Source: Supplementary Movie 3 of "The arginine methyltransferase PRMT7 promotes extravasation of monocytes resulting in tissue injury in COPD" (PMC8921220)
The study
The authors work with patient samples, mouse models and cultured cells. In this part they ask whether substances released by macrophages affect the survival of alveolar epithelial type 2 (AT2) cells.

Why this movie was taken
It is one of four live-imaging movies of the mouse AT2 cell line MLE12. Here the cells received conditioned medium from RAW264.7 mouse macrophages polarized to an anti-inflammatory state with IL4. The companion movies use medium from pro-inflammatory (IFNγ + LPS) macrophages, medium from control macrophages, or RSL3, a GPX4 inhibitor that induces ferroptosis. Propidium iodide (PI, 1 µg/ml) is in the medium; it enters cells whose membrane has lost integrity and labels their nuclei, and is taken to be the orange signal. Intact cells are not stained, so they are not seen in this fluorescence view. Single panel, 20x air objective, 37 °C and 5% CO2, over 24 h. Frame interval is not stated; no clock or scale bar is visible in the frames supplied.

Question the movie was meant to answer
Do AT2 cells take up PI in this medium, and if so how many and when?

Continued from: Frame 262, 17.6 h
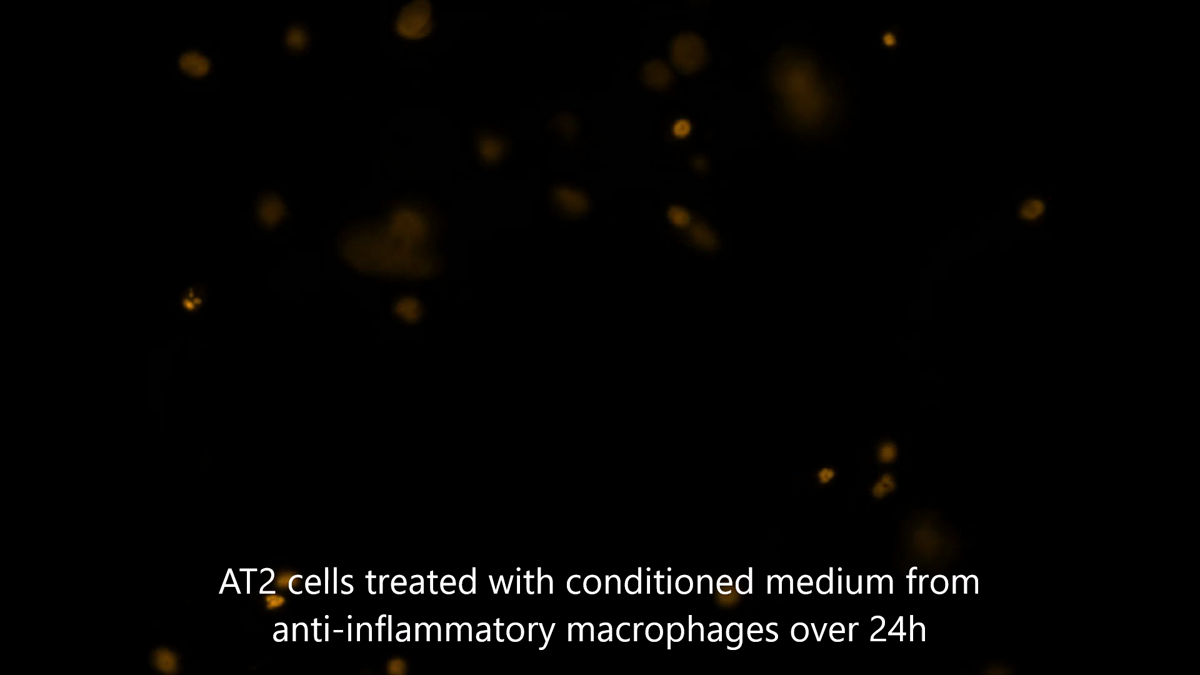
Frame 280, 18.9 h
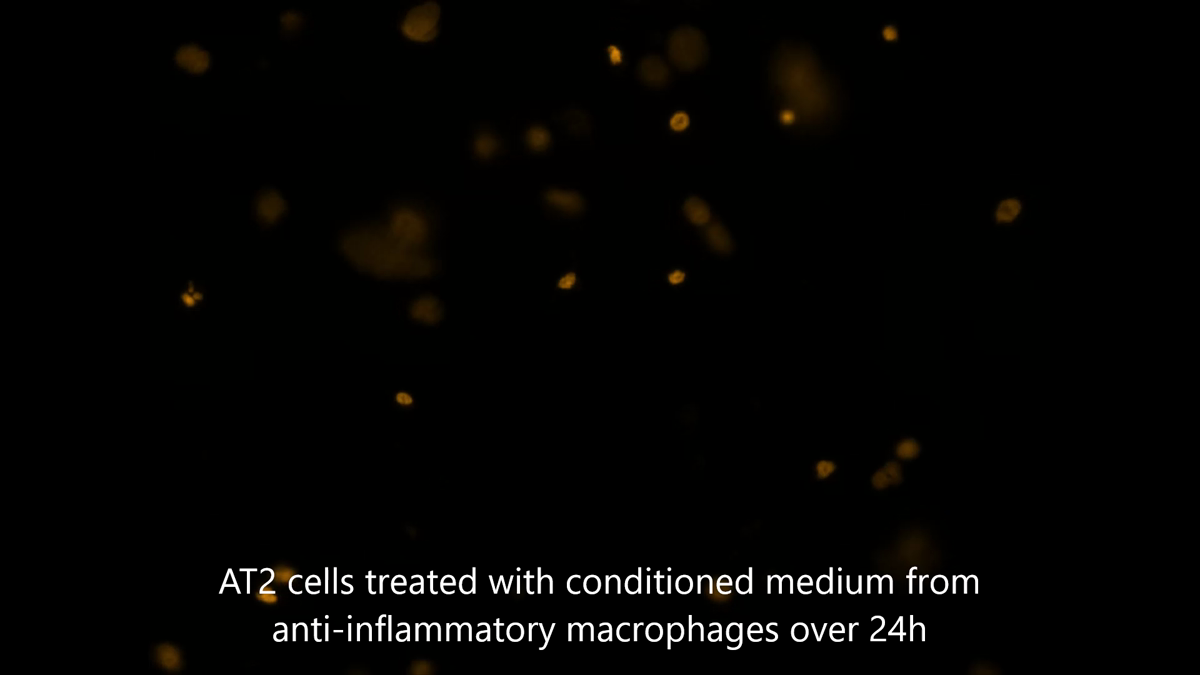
AT2 cells keep dying singly, with three convincing new propidium iodide-positive nuclei in about 1.3 h and two more probable, similar to or slightly above the previous rate. Two fit the slow-leak pattern: a faint spot below the ring-like nucleus is bright by 17.8 h, and another, barely visible from 18.4 h, floods by 18.9 h. A third lights up alone below the old cluster by 18.7 h. The two probable deaths appear already bright near a field edge and then shift inward, so they could be corpses carried in.

The nucleus bright at 17.8 h apparently travels past an older pair by 18.2 h while its neighbours hardly move. This is fast for passive displacement by crawling neighbours, so it has probably detached and been swept by medium. Such jumps mean one corpse could be counted twice between frames.

The ring-like nucleus keeps its bright rim, perhaps chromatin condensed at the nuclear edge. A blurred body appearing at 18.2 h stays uncounted.

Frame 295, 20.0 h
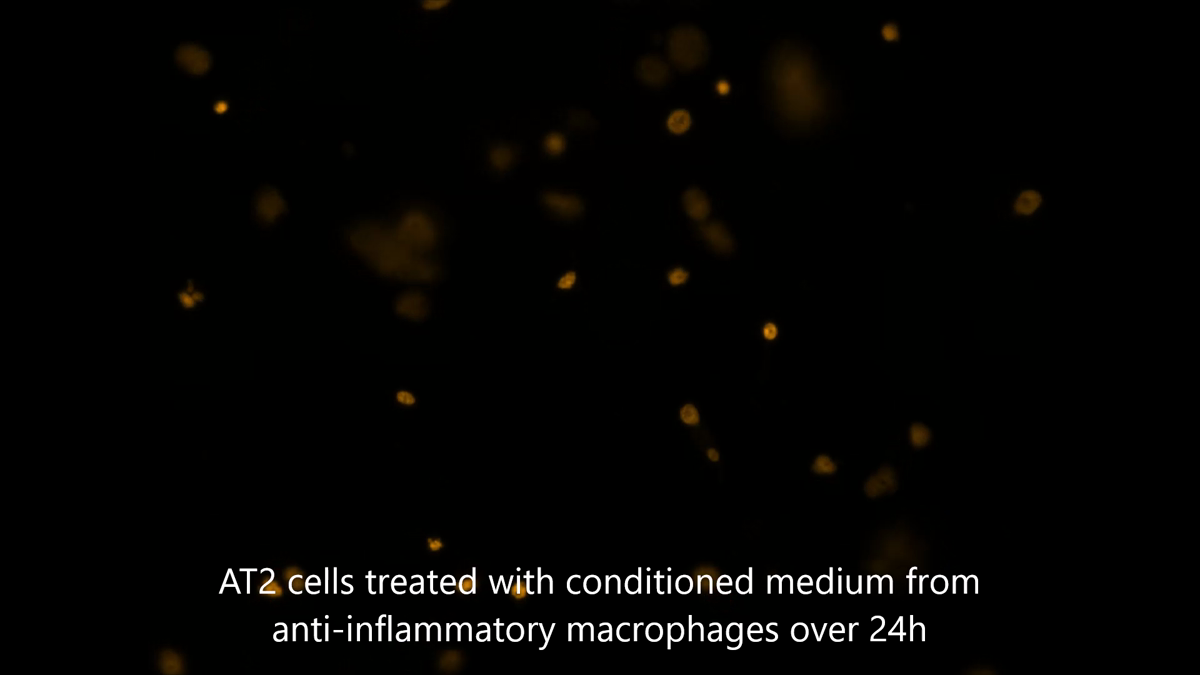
AT2 cells continue to lyse singly, with three convincing new sites of propidium iodide uptake in about an hour, near the recent rate. All were faintly stained beforehand, strengthening the slow-leak pattern. One cell is barely visible by 19.4 h and floods by 19.8 h. The other two sites, already faint at 18.9 h, become bright only at 20.0 h: one holds small nuclear pieces, the other a larger nucleus and a small one joined by weak signal. That pair could be one fragmenting nucleus or two neighbours dying together. A spot bright by 19.1 h near a corner then shifts, so it is only a probable death, as are the new spots behind the caption.

A bright nucleus from above the ring-like one apparently crosses the field, appearing midway at 19.4 h only, so the medium has probably swept a detached corpse along. The ring-like nucleus broadens and dims as its dark centre fills in, consistent with chromatin loosening after lysis. The macrophage medium's contribution remains unresolved.

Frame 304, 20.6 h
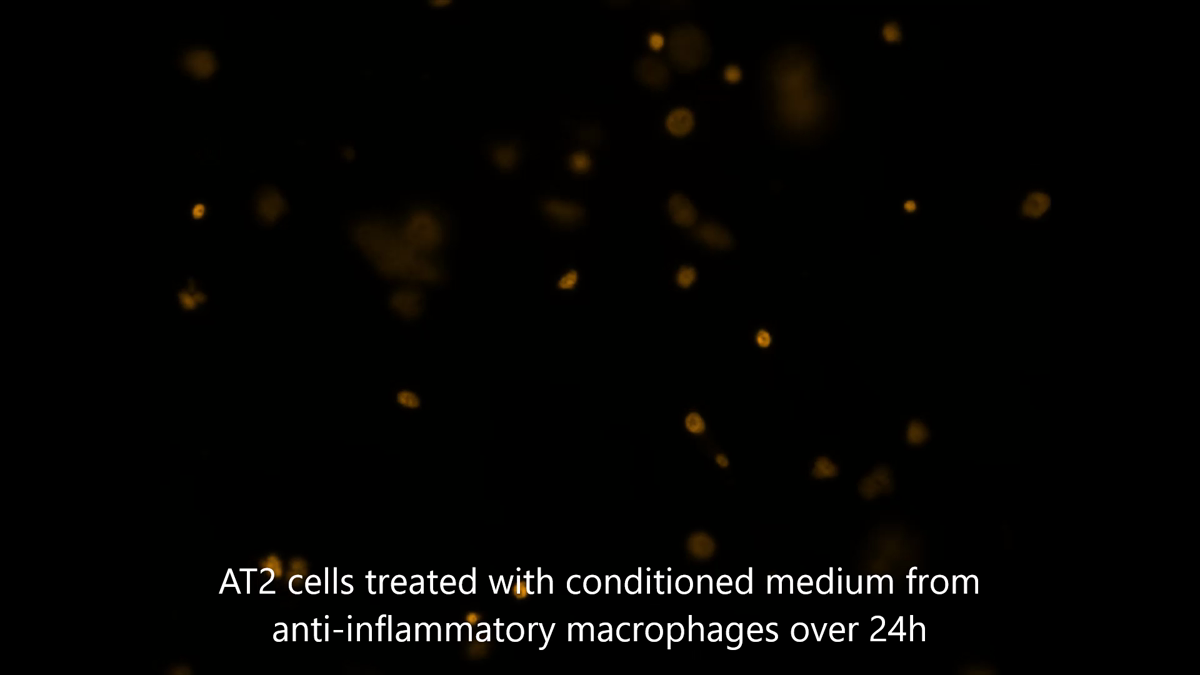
AT2 cells continue to lyse one at a time, with two new propidium iodide-positive nuclei in about 40 minutes, close to the recent rate. The clearer one, inward from the lone nucleus at the side edge, is a barely visible speck until 20.4 h and bright at 20.6 h, so a slow leak again ends in abrupt barrier failure. The other appears by 20.4 h beside two blurred bodies, but its earlier stage is less clear. A weakly stained spot above the old cluster strengthens only slightly and may be another leaking cell.

The larger and smaller nuclei joined by weak signal shift together, which favours one fragmenting or still-connected cell over two separate deaths. Elsewhere, a compact bright nucleus travels well past its nearly stationary neighbours, as expected of a detached corpse, and the fragmented remains above the caption leave their place by 20.2 h. The number of stained bodies therefore underestimates cumulative death if corpses are lost. The ring-like nucleus keeps widening and dimming, consistent with loosening chromatin.

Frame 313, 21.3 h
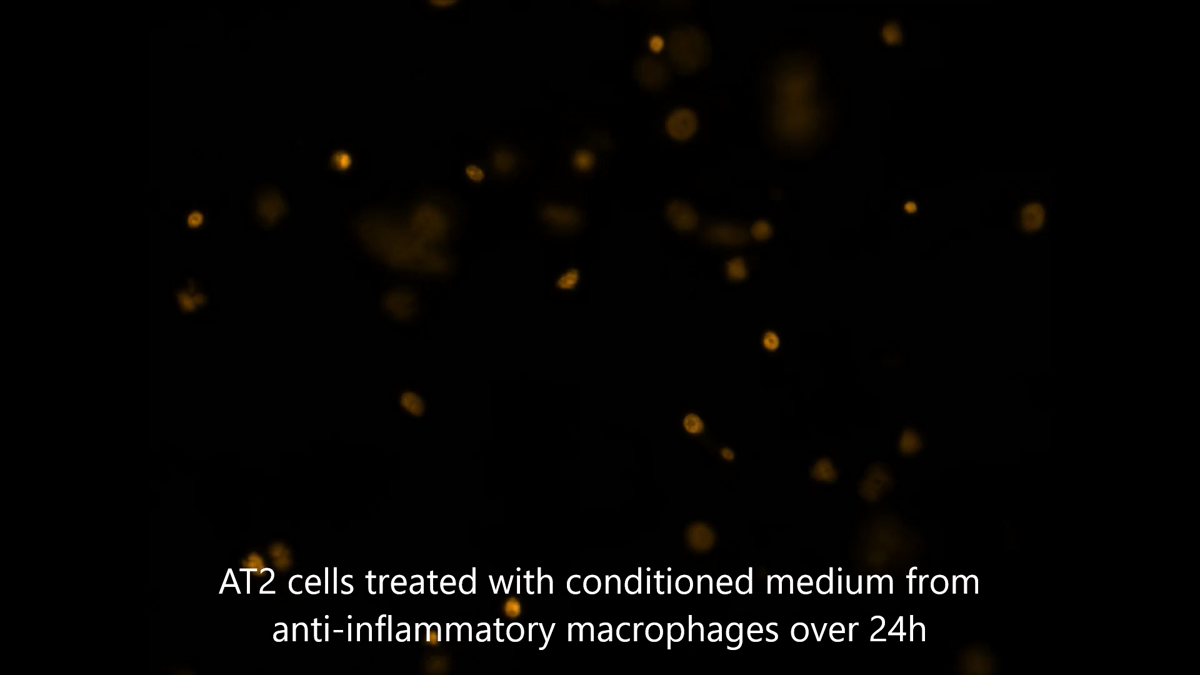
AT2 cells continue to die singly in the macrophage medium, with one convincing new lysis and one probable in about 40 minutes, no faster than before. The convincing one resolves the weak spot above the old cluster: that cell holds only a trace of propidium iodide until 21.1 h, then floods by 21.3 h in the same place. A partly leaky membrane therefore seems to have failed within about 15 minutes. The probable death, between that cell and the blurred bodies beside it, appears already bright at 21.3 h without a faint stage, so it could also be a corpse carried in.

Most other change is dead cells moving. A stained nucleus travels from near the top group to the blurred pair by 21.1 h, and another corpse shifts toward it by 21.3 h while nearby nuclei stay put. Local flow or unseen living cells could be gathering them. The smaller of the linked nuclei swings slightly at a nearly constant distance from the larger, supporting a physical tether.

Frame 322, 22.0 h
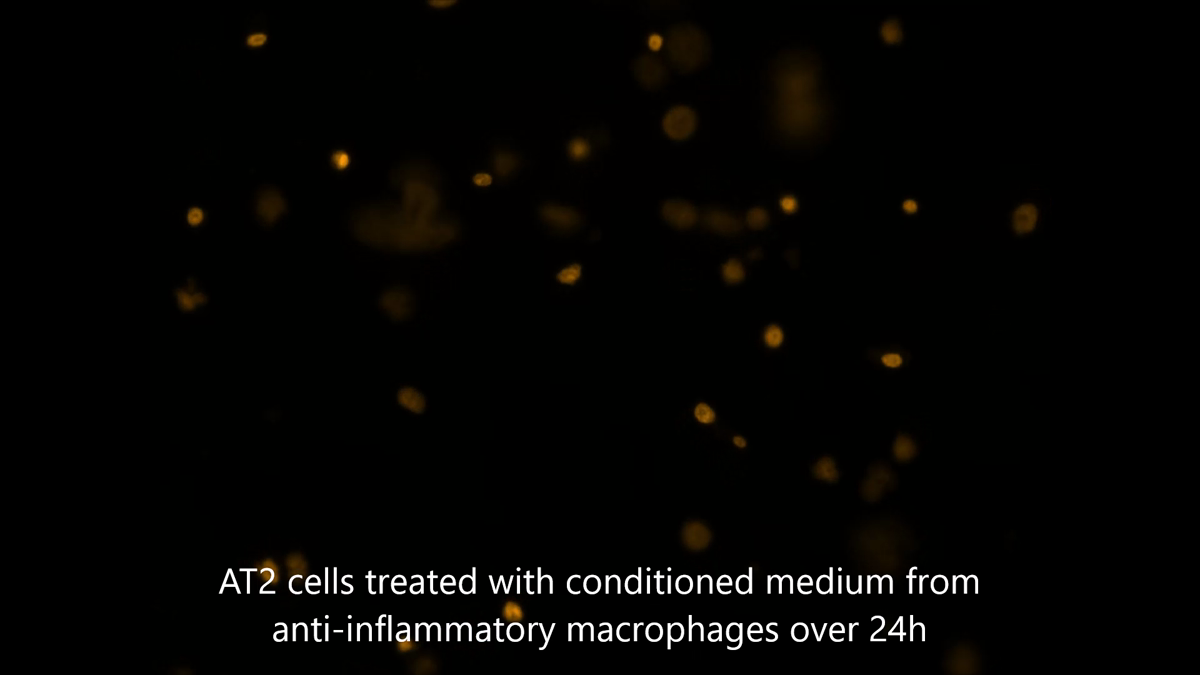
AT2 cells are still lysing singly in the macrophage medium, with three convincing new propidium iodide-positive nuclei in about 40 minutes. That is slightly above the last two intervals, but too few to call an acceleration. Two follow the slow-leak pattern: the cell beside the row of blurred bodies holds only a trace of dye at 21.3 h and floods by 21.5 h, while another, above the group of older corpses toward the side edge, stays barely visible until 21.7 h and is bright at 22.0 h. Weak signal beside that second nucleus could be dye bound to cytoplasmic RNA. The third, alone near a top corner, is dim at 21.7 h and bright by 22.0 h, so its dye uptake was more gradual.

Two faint spots near the blurred row may be further leaking cells. A nearby stained nucleus widens as its dark centre fills, again consistent with chromatin loosening, and the linked nuclei keep moving together, supporting the tether.

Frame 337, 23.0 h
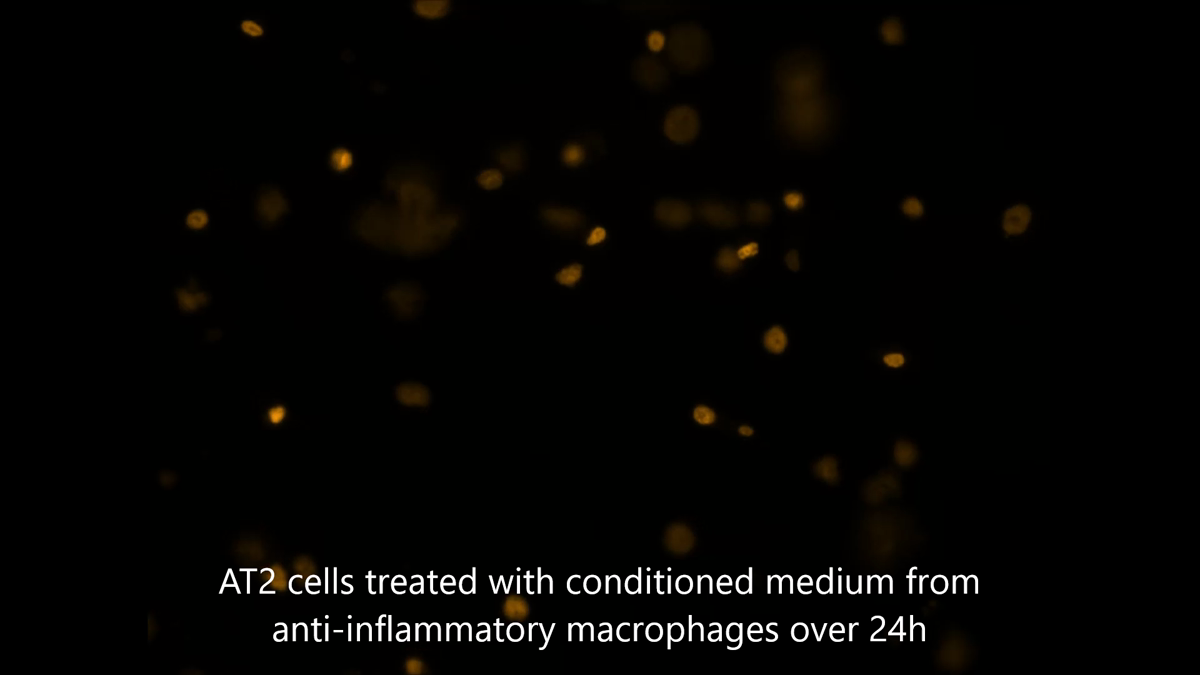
AT2 cells are still lysing singly in the macrophage medium, with three convincing new propidium iodide-positive nuclei in about an hour, so the death rate shows no clear acceleration. One of the two faint spots below the blurred row floods by 22.2 h as a two-lobed nucleus, confirming a leaking cell; the other stays faint, so it may be still leaking or just unfocused debris. A second nucleus lights up below the old cluster by 22.5 h, with little visible warning. The third, alone toward the lower side edge, is barely stained until 22.5 h, dim at 22.7 h and bright by 22.9 h, catching the final barrier failure in steps.

The smaller linked nucleus swings around the larger at nearly constant distance, further supporting a tether. Several older nuclei widen and dim while holding their places, consistent with loosening chromatin, although the widening one between the blurred row and the linked pair keeps a small dark centre. Faint bodies near the side edge come and go, so I leave them uncounted.

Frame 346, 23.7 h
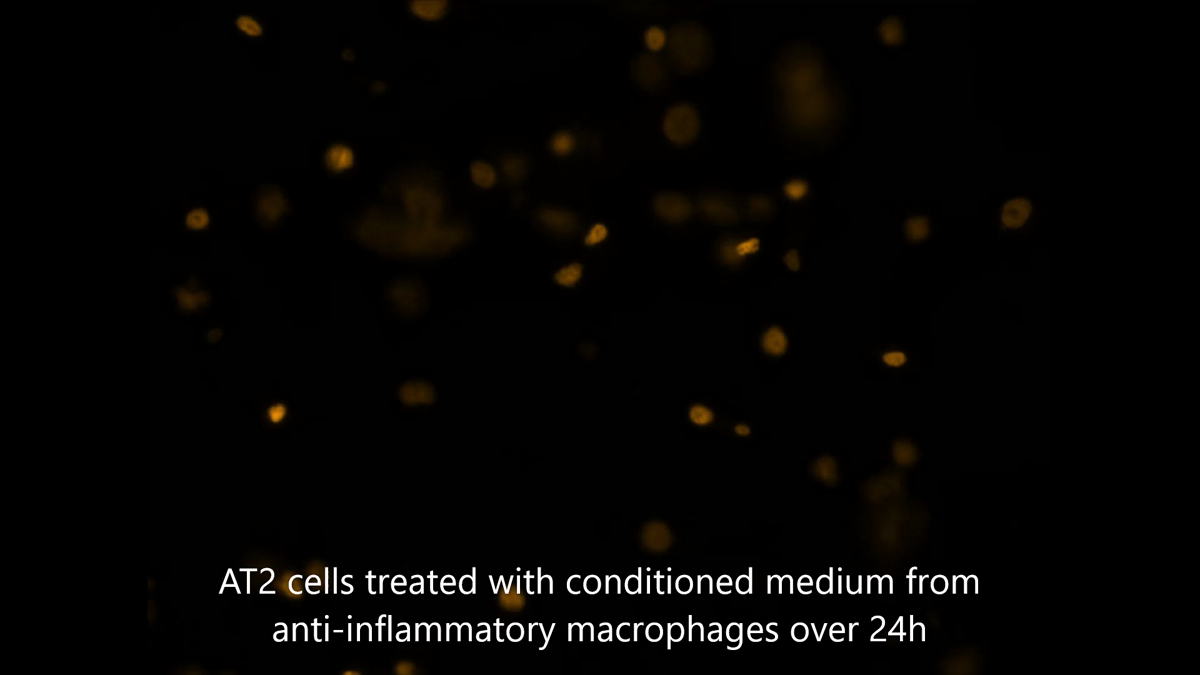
The AT2 cells show a slow stretch near the end of the day, with one probable new lysis in these 40 minutes. It lies cut off by the bottom edge of the field: a trace of propidium iodide builds there over several images and turns into a bright sliver in the same place by 23.7 h, the slow-leak pattern seen in other cells, although a corpse drifting in cannot be fully excluded. A few other cells may be at the leaky stage, since three faint spots toward one side strengthen slightly and another, barely visible, appears mid-field by 23.7 h, but none goes on to fill with dye. A gap this short fits scattered deaths occurring at random, so it is not evidence that dying is stopping.

Dead cells account for the rest. One nucleus near the side edge shifts and blurs, mostly by 23.5 h, probably a loosened corpse, while the linked pair stays together and several recent nuclei widen and dim.

Overall, roughly 30 convincing deaths, mostly after 12 h, show late, asynchronous lysis. The control-medium movie holds a similar number of stained bodies at this stage, so nothing here points to the IL4-macrophage products raising lysis above that of control medium. Without the total cell number, the fraction killed is unknown.

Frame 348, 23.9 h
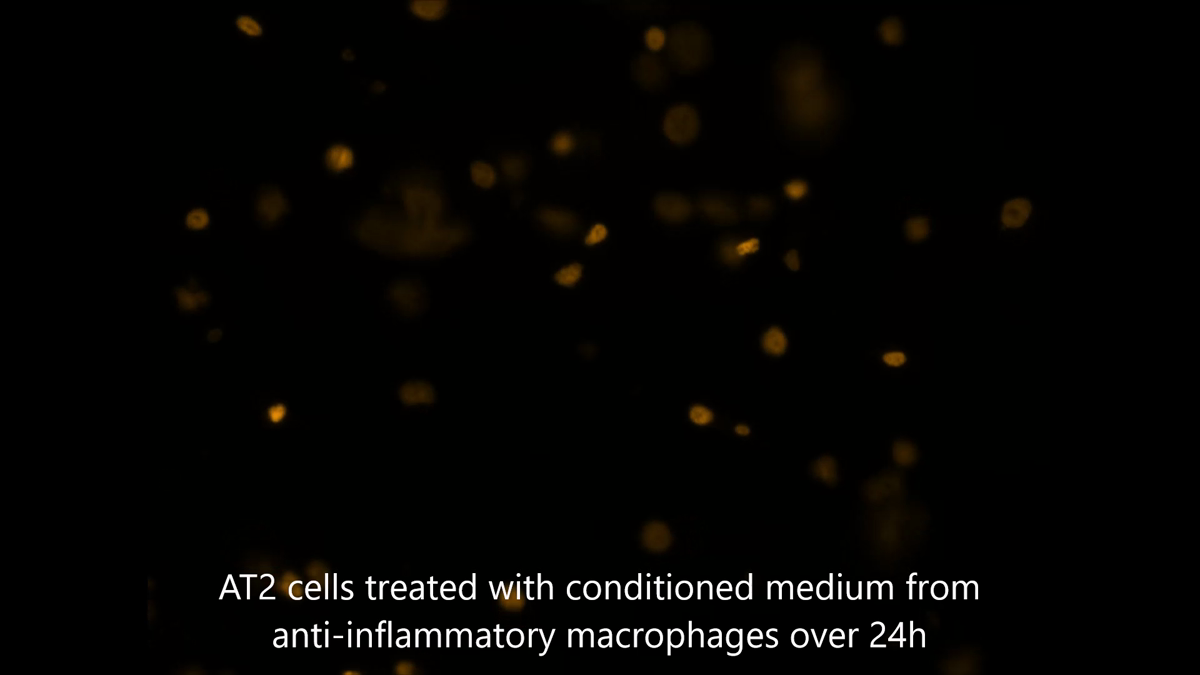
No AT2 cell visibly loses or regains anything here: every propidium iodide-positive nucleus, including the blurred, loosely held corpses that drifted earlier, keeps its shape, position and brightness. The faintly stained spots, including the one in mid-field, neither flood with dye nor fade, so whether they are leaking cells or unfocused debris stays unresolved.

Only the caption moves, because the same image is being held on screen and no culture time has passed. The stillness therefore cannot be read as cells surviving or death stopping. What stands is the pattern already seen: scattered, late lysis in the IL4-macrophage medium.

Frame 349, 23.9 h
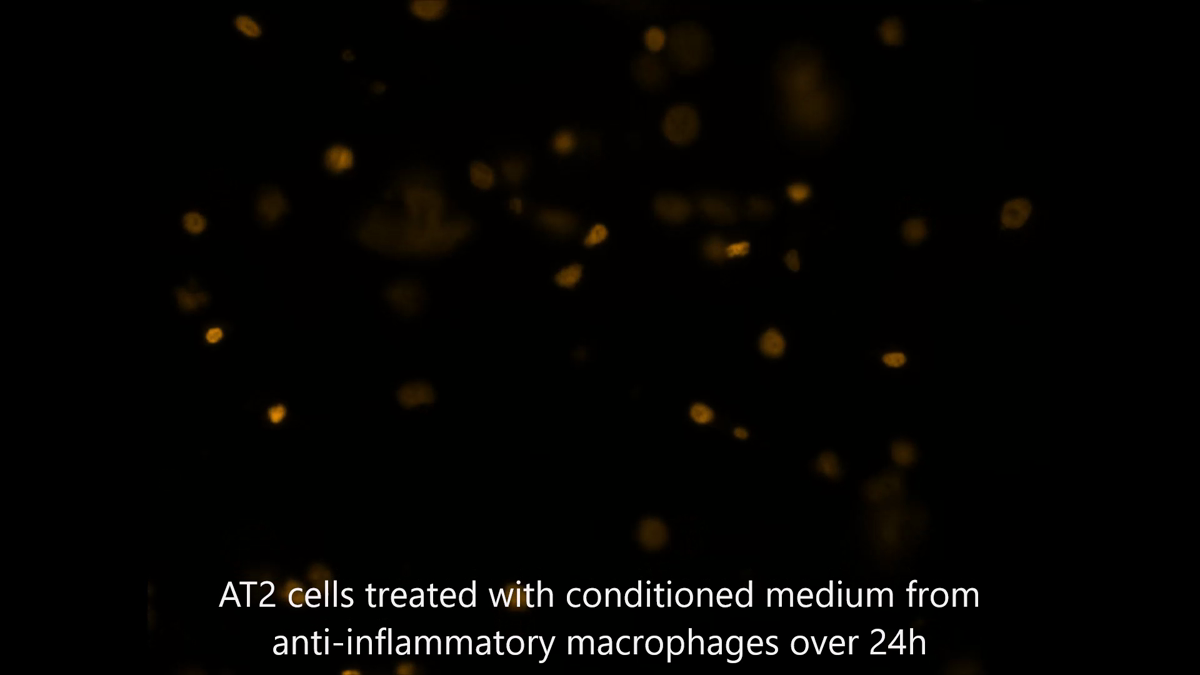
One more AT2 cell loses its membrane barrier at the end of the day. Near the side edge, between a fragmented older nucleus and a compact bright one, a spot whose trace of propidium iodide had been building slowly for about two hours becomes a small, bright, sharply outlined nucleus in the same place within one image interval. That rules out a drifting corpse and repeats the slow-leak pattern, in which a partly permeable cell abruptly fails and dye floods its nucleic acid. The small nucleus suggests condensed chromatin, though the death route stays unknown.

A faint new spot beside the blurred remnants near the old cluster has strengthened and may be another leaking cell, while the mid-field one shifts slightly without filling. Several corpses also move by small, differing amounts, including a bright nucleus and its blurred partner, which shift together.

Culture time has advanced here, and scattered lysis is still continuing in the macrophage medium.

